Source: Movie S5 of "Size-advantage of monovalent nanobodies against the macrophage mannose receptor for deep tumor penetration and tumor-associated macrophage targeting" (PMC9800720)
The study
The authors inject mice with fluorescent nanobodies (small single-domain antibody fragments) against the macrophage mannose receptor (MMR, CD206). They compare a monovalent form with a larger bivalent form (two identical nanobodies joined by a linker) by live imaging in liver, healthy muscle and tumour.

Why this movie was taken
It is the bivalent-nanobody condition in healthy tissue. The exposed hind-leg muscle of an anaesthetised, tumour-free C57Bl/6 mouse is filmed by two-photon intravital microscopy. Green is FITC-dextran (2000 kDa), injected intravenously to show the blood vessels; red is taken to be the Cy5-labelled bivalent anti-MMR nanobody (the colour key is not stated). The nanobody was injected intravenously about 20 s after recording began. Single panel; Z-stacks about 17.8 s apart, apparently shown as projections. The printed clock (min:s) runs from 00:00 to 11:34 over 40 frames. Scale bar 100 µm.

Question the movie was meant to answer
Where is the nanobody signal in healthy muscle after injection, inside and outside the vessels, and how does it change over time?

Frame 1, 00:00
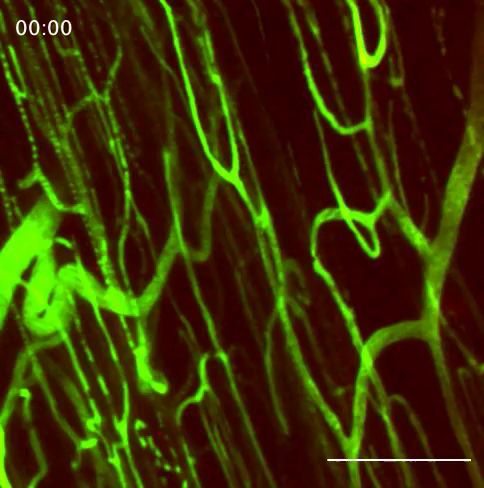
Healthy skeletal muscle is perfused by capillaries that run alongside the long muscle fibres, join through cross-links and loops, and connect to wider arterioles and venules. Here FITC-dextran fills that network, while the unlabelled fibres occupy the dark strips between the parallel capillaries. The dextran stays sharply within the vessels, with no obvious haze around them, so the vessel wall is holding back this 2000 kDa tracer. Several capillaries look beaded or dashed, probably because blood cells that exclude the dextran pass in single file between plugs of labelled plasma, which suggests flow, though one frame cannot prove it.

From other work, muscle capillaries have a continuous endothelium that lets small proteins through far more readily than large polymers, and MMR-bearing resident macrophages lie in the connective tissue outside, often near vessels. A bivalent nanobody, roughly 30 kDa, should therefore first mark the plasma, then cross into the interstitium, where it can bind MMR or wash back out, while the kidneys clear it from blood.

The tissue is now at its pre-injection baseline. The weak, diffuse nanobody-channel signal, including the tint in the wide vessels, must be background, autofluorescence or dextran bleed-through. Later signal has to be judged against it.

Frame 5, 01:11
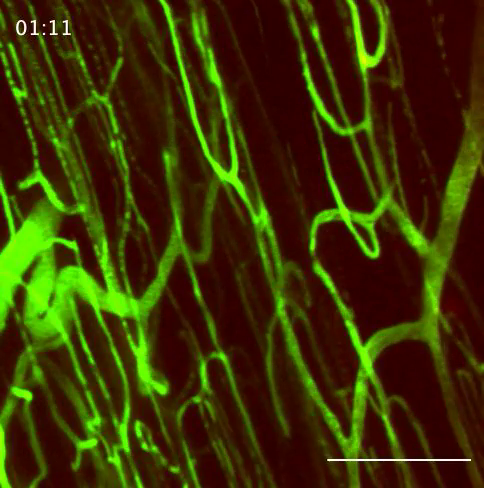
The muscle is still perfusing normally, and no nanobody is detectable in it yet. Although about 50 s have passed since the nominal injection, the nanobody channel stays at its baseline level in both the wide vessels and the strips of muscle fibre. A mouse's blood recirculates within seconds, so transit time alone should not explain the delay. More likely the dose was still entering slowly or sitting in the injection line, or its plasma level is too low to show beside the strong dextran signal.

The capillaries' beaded pattern changes from one stack to the next, and a few segments switch between dashed and continuous filling. This strengthens the earlier reading that blood cells are moving through between plugs of labelled plasma, with cell and plasma content varying from branch to branch. The dextran remains inside the vessels, so the wall still retains the large tracer. Nothing here yet tests whether it lets the nanobody through.

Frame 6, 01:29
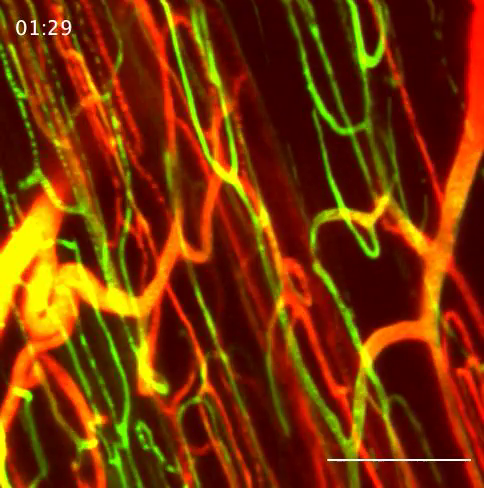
The nanobody has now reached the muscle in the blood. Within one stack interval its signal jumps from baseline to strong in the wide vessels, their branches and many capillaries, including some that dextran showed only faintly. Such an abrupt rise points to a bolus arriving, so the earlier delay was probably in delivery rather than a slow build-up below detection. Uptake and washout are best timed from about here.

Filling is uneven: several capillary loops still carry only dextran, even where they connect to vessels containing nanobody. Different path lengths and flow rates could leave these branches waiting for the front. However, a stack's depths are recorded in sequence, so some may simply have been imaged before it arrived, and this frame cannot establish flow order.

The nanobody is still mostly confined to vessel lumens. Most fibre strips stay dark, and the few hazy bands are probably deeper, out-of-focus vessels. No macrophage-like cells stand out, so neither leakage nor MMR binding is yet shown.

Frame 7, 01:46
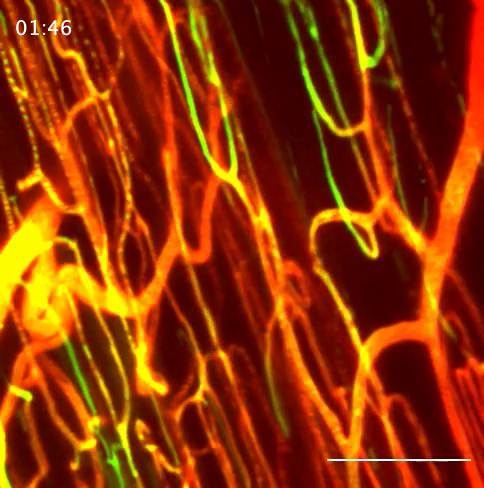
The nanobody is spreading from the first-reached vessels into the rest of the capillary bed. Many capillaries that carried only dextran one stack ago, including long branches between the fibres and the arched one joining the wide vessel's side branches, now carry both. Several of the first to fill have dimmed in the nanobody channel, as expected if the concentrated first pass is moving on and mixing into the whole blood volume; renal clearance is probably too slow to explain a drop within 18 s.

A few hairpins and loops remain dextran-dominated, some with nanobody in only part of their length. Depth-by-depth recording could delay a branch by at most one stack, so these probably receive fresh plasma slowly.

The hazy bands have faded along with the early vessels, supporting deeper vessels rather than leakage. Fibre strips remain dark apart from a faint lift too small to call extravasation, and no macrophage-like cells are labelled.

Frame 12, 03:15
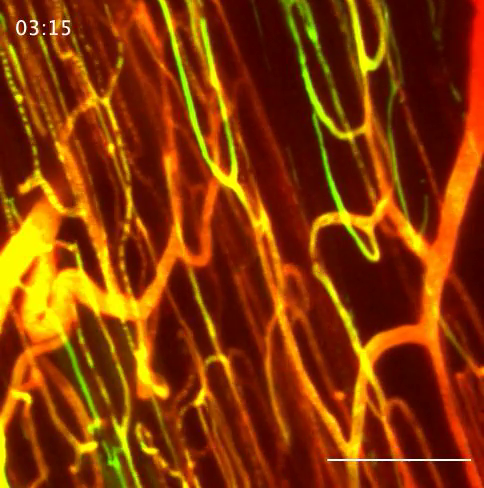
The nanobody's first pass has given way to a slow fall in plasma level. The wide vessels' branches still carry it, but where the display is not saturated its signal is some 10–20% below the 01:46 level, while dextran has changed little. Mixing should be largely complete within the first minute, so this later decline probably reflects renal filtration plus escape into tissues throughout the body, though neither is shown here.

One hairpin filled late, becoming nanobody-rich from 02:04 to 02:22, and is already turning back toward dextran. Its dextran dipped as nanobody entered and is now rising again, so different plasma probably passed through it for under a minute. Other dextran-dominated branches have gained little about 90 s later, probably because plasma in them is replaced very slowly.

Flow also shifted beside that hairpin. A thin capillary that had ended short of a branching node joined it at 02:22–02:40, as the faint cross-link between node and hairpin faded from view. The arched capillary briefly broke into dashes and lost much of its nanobody along one limb, then recovered. Blood-cell traffic and plasma supply therefore vary within single branches.

Fibre strips keep only the faint lift that came with arrival. No clear macrophage-like cells are labelled, so the visible nanobody remains mainly intravascular.

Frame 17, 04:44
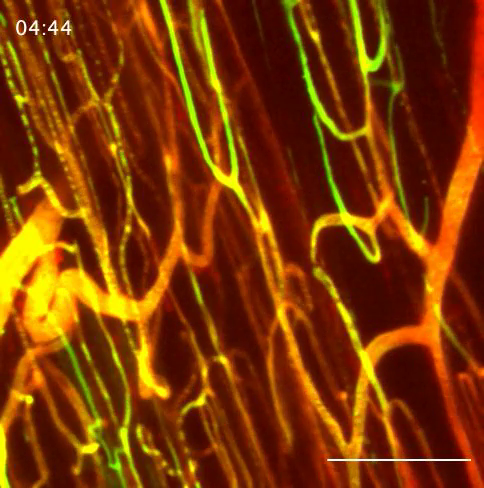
The nanobody has begun to collect at fixed sites outside the vessels while its plasma level falls. Small dextran-free patches have brightened in place since 03:15, under the coiled vessel's branches, below the small loop off the side branch, and against the coiled vessel itself, where the signal is the strongest. These sites brighten while their supply declines, so they are gaining nanobody rather than showing more plasma. Perivascular MMR-bearing macrophages would explain this, but most outlines are still blurred and trapping in connective tissue is possible. The fibre strips keep their faint, even lift.

The hairpin that briefly became nanobody-rich has lost it steadily over about two and a half minutes since 02:22, and is again dextran-rich. Its dextran returned to the pre-injection level as nanobody fell. Loss across the wall alone would not raise dextran, so an inflow of nanobody-poor, dextran-rich plasma fits better. Where such plasma came from is not visible; an upstream loop with little exchange is one possibility.

Beside that hairpin, the thin cross-link that had emptied around 02:40 refilled at 03:51, brighter than before and mainly with dextran, and has stayed filled. It probably takes plasma from its dextran-rich neighbour. The wide vessels still carry clear nanobody.

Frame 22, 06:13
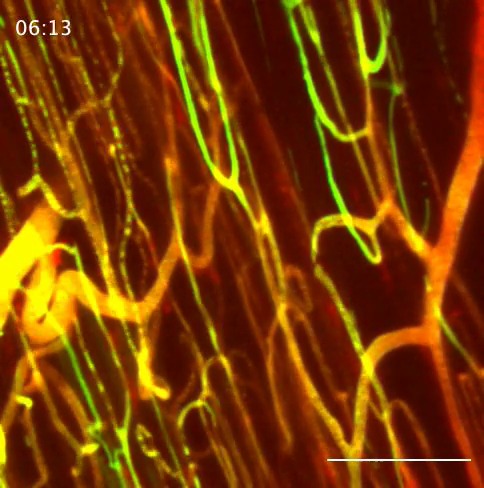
The nanobody keeps collecting at discrete sites outside the vessels while its plasma level falls. The nanobody-only patches beside several capillaries and near the branches of the wide vessel have strengthened further in place, though more slowly than before 04:44. The one against the coiled vessel persists with little change. The patches carry no matching dextran, so they are unlikely to be plasma in unseen capillaries or a general leak; the wall appears to pass the small protein while still holding the polymer.

Their fixed positions and rise against a falling plasma supply suggest local retention, probably on perivascular MMR-bearing macrophages. This strengthens the earlier tentative reading, but without a cell marker or a non-binding control in this movie, trapping in connective tissue remains possible. The fibre strips show only faint haze, so any free interstitial nanobody is dilute.

The capillaries are becoming more dextran-dominated, and the hairpins stay nanobody-poor. One arched capillary below the coiled vessel's branch point has changed from dashed to continuous filling along one limb, probably because fewer blood cells are entering it.

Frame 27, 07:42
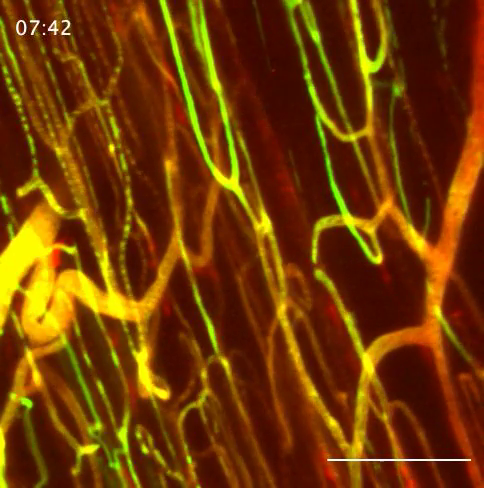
The nanobody is continuing the slow exchange from plasma to fixed sites outside the vessels. The perivascular patches keep their positions, and several are modestly clearer, including those beneath the coiled vessel's branches and beside the arched capillary. The one against the coiled vessel has changed little. Persistence while the plasma level drifts down supports retention over freely diffusing leak, most likely on MMR-bearing macrophages, although outlines are poorly resolved and non-specific trapping is not excluded. The fibre strips remain nearly dark, and dextran still shows no matching leak.

One short capillary below the coiled vessel, and the branch it feeds or drains, has lost much of its nanobody over about four stacks while its dextran held steady. The wider plasma level fell far less over the same minute, so body-wide clearance does not explain it. Inflow of nanobody-poor plasma or local loss across the wall could, and the frames do not separate them.

In the latest stack, the vessel segment just below the nanobody-poor hairpin has suddenly filled with dextran-rich plasma, after carrying mainly nanobody until one stack earlier. Flow through that junction has probably shifted, letting the hairpin's plasma move on. The wide vessels still carry nanobody, so supply to the tissue continues.

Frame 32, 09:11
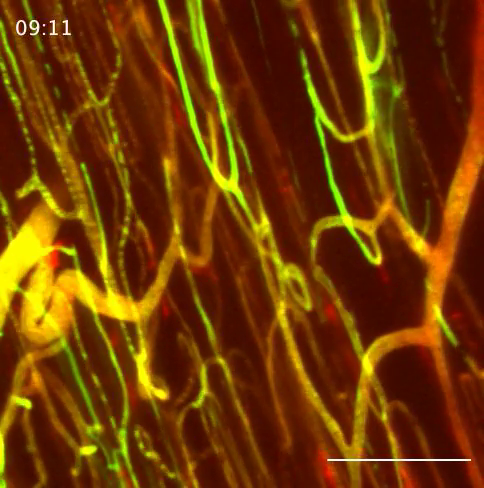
The capillary wall is now probably leaking dextran at one spot. At 08:00, one stack after the segment below the nanobody-poor hairpin began filling with dextran-rich plasma, a diffuse dextran haze appeared beside that segment, the hairpin and its thin cross-link. It built up over about three stacks and has since held, so the earlier absence of dextran leak no longer applies here. The segment itself has stayed brightly filled, and the dextran-rich plasma is reaching farther down the vessel. The close timing suggests that the flow shift brought plasma, and perhaps pressure, to a damaged wall. Surgery or laser exposure could have caused the damage, though a newly filled out-of-focus vessel is not excluded. The haze carries little nanobody, as expected if the leaking plasma is nanobody-poor.

The nanobody patches elsewhere remain fixed and free of dextran, and some are slightly brighter, so their retention does not depend on this leak.

Flow continues to redistribute. The short capillary below the coiled vessel and its connected branch regained nanobody within one stack at 08:18, favouring changing plasma supply over irreversible local loss. The small mid-field loop filled stepwise with dextran-rich plasma from 08:36, and one capillary near the coil became continuous, probably carrying fewer blood cells. The wide vessels still supply nanobody.

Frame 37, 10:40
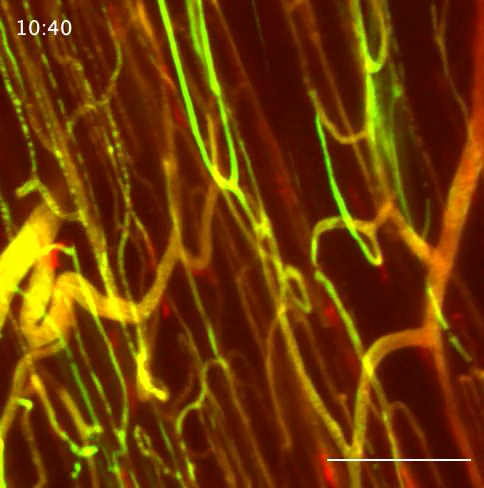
The leaked dextran is spreading slowly along the muscle fibre beside the hairpin. Close to the filled segment the haze has held steady, but farther along it has brightened and drawn out into fibre-parallel streaks, which fits polymer moving through the narrow connective-tissue space between fibres better than a newly filled vessel. Most of the build-up was over by 08:36, so the leak may have slowed. Other capillaries show no such haze, so the barrier failure is probably local.

Plasma supply keeps shifting between branches. The wide loop joining the segment below the hairpin has been losing both tracers along its far limb since 09:47, dextran most, over several stacks, while its descending branch stayed dextran-rich. Less plasma is probably entering that limb, through diverted flow, a plug or a narrowed inlet. Below the coiled vessel, one capillary gained both tracers at 09:47 and a neighbour gained mainly dextran at 10:23. In the latest stack, the dashed capillary beside the large vessel became continuous and carried more nanobody, as if fresh plasma had entered it.

The extravascular nanobody patches keep their places with little further brightening, so accumulation has slowed near a plateau. This fits retention, probably on MMR-bearing macrophages. The wide vessels still carry nanobody, so plasma clearance is incomplete.

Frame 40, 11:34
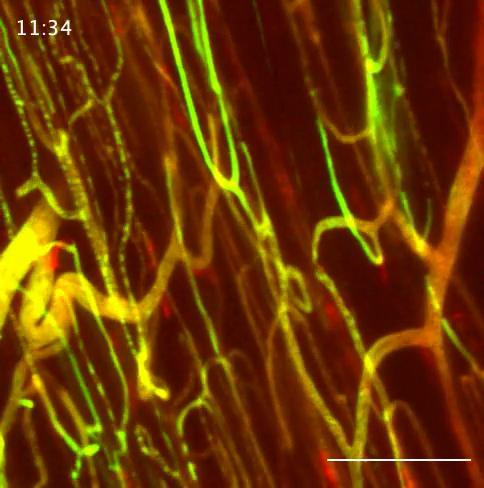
The muscle ends the recording with nanobody in two places: still circulating in plasma, and held at fixed sites outside the vessels. About ten minutes after arrival, the wide vessels still carry it clearly, though in unsaturated branches at roughly half of the early signal. The dextran-free patches beside the coiled vessel and among the capillaries keep their positions, with no further brightening. This supports the plateau reading, probably net binding to perivascular MMR-bearing macrophages that has levelled off. The fibre strips stay nearly dark, so nanobody has not visibly flooded the interstitium. Cell identity and MMR specificity remain unproven in this movie.

The wide loop near the hairpin has not refilled. Its far limb has dimmed further in both tracers and is now faint, while the descending branch remains dextran-rich, so a lasting fall in plasma supply to that limb is more likely than a passing fluctuation. The capillary beside the large vessel has stayed continuous and nanobody-bearing since 10:40. Elsewhere beaded patterns keep changing, consistent with continuing blood-cell traffic.

The dextran haze persists beside its hairpin and is slightly more extensive, without an obvious matching leak elsewhere, so the barrier defect probably remains local.

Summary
Muscle capillaries supply the fibres with plasma, and their walls hold back large polymers while letting some small protein escape into the connective tissue. At 00:00, dextran filled the vessels and the nanobody channel was at background. Nanobody was still undetectable at 01:11, then arrived abruptly at 01:29, probably after a delivery delay; the paper's two other muscle movies show the same arrival time. By 01:46 it had spread through most capillaries while some first-filled vessels dimmed, as expected for a bolus mixing into the blood. Some dextran-rich hairpins received little.

From 03:15 the plasma signal declined slowly, probably through renal filtration and escape into tissues. Small extravascular patches brightened fastest between about 03:15 and 04:44, more slowly to about 09:00, then held steady to 11:34. They probably reflect retention on perivascular MMR-bearing macrophages; in other work CD206 marks tissue-resident macrophages (PMC9678897). The fibre strips stayed nearly dark. Capillary plasma supply kept shifting, and from 08:00 dextran spread outside one vessel segment. At 11:34 nanobody remained in plasma.

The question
The movie answers this partly. Location is fairly clear: nanobody is overwhelmingly intravascular at 01:29–01:46 and still visible in the wide vessels at 11:34, though reduced. Outside, it appears as a few discrete, dextran-free patches, growing by 04:44 and level from about 09:00. It does not visibly flood the fibres or their surroundings.

This movie alone does not show that the patches are macrophages or MMR-dependent. Companion movies help: with the monovalent form (Movie S4), similar patches are more numerous and plasma signal falls much further by 11:34, while after excess unlabelled bivalent nanobody (Movie S6) monovalent signal forms a diffuse haze with almost no discrete patches. That supports MMR binding, but the blocking test used the other format, and each movie shows one field. Projections overlay depths and brightness is uncalibrated and partly saturated, so true clearance and uptake rates cannot be measured.

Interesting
1. Some hairpins stay dextran-rich but nanobody-poor from 01:46. Their plasma may be replaced slowly, leaving pre-injection dextran. One became nanobody-rich at 02:04–02:22, then lost nanobody by 04:44 as dextran rose, which favours changing inflow over wall escape or Cy5 bleaching alone. Movie S6 also has such vessels. A second-colour large dextran co-injected with nanobody, line-scan flow measurements and reduced laser exposure could separate the causes.

2. Dextran spreads along the fibres beside one segment from 08:00, one stack after that segment filled with dextran-rich plasma. A local barrier failure is likely, perhaps from surgery or light exposure, with the flow shift exposing it, so late nanobody escape there may be abnormal. Varying laser dose, imaging without injected nanobody and staining endothelial junctions would test this.

3. Individual capillaries change tracer content within one to four stacks; one below the coiled vessel lost nanobody over 06:31–07:42 and regained it in one stack at 08:18, and one loop limb largely emptied from 09:47. I am fairly confident that supply was redistributed, but not why. Faster imaging with labelled red cells, leukocytes and pericytes could distinguish plugging, altered cell entry and vessel tone.

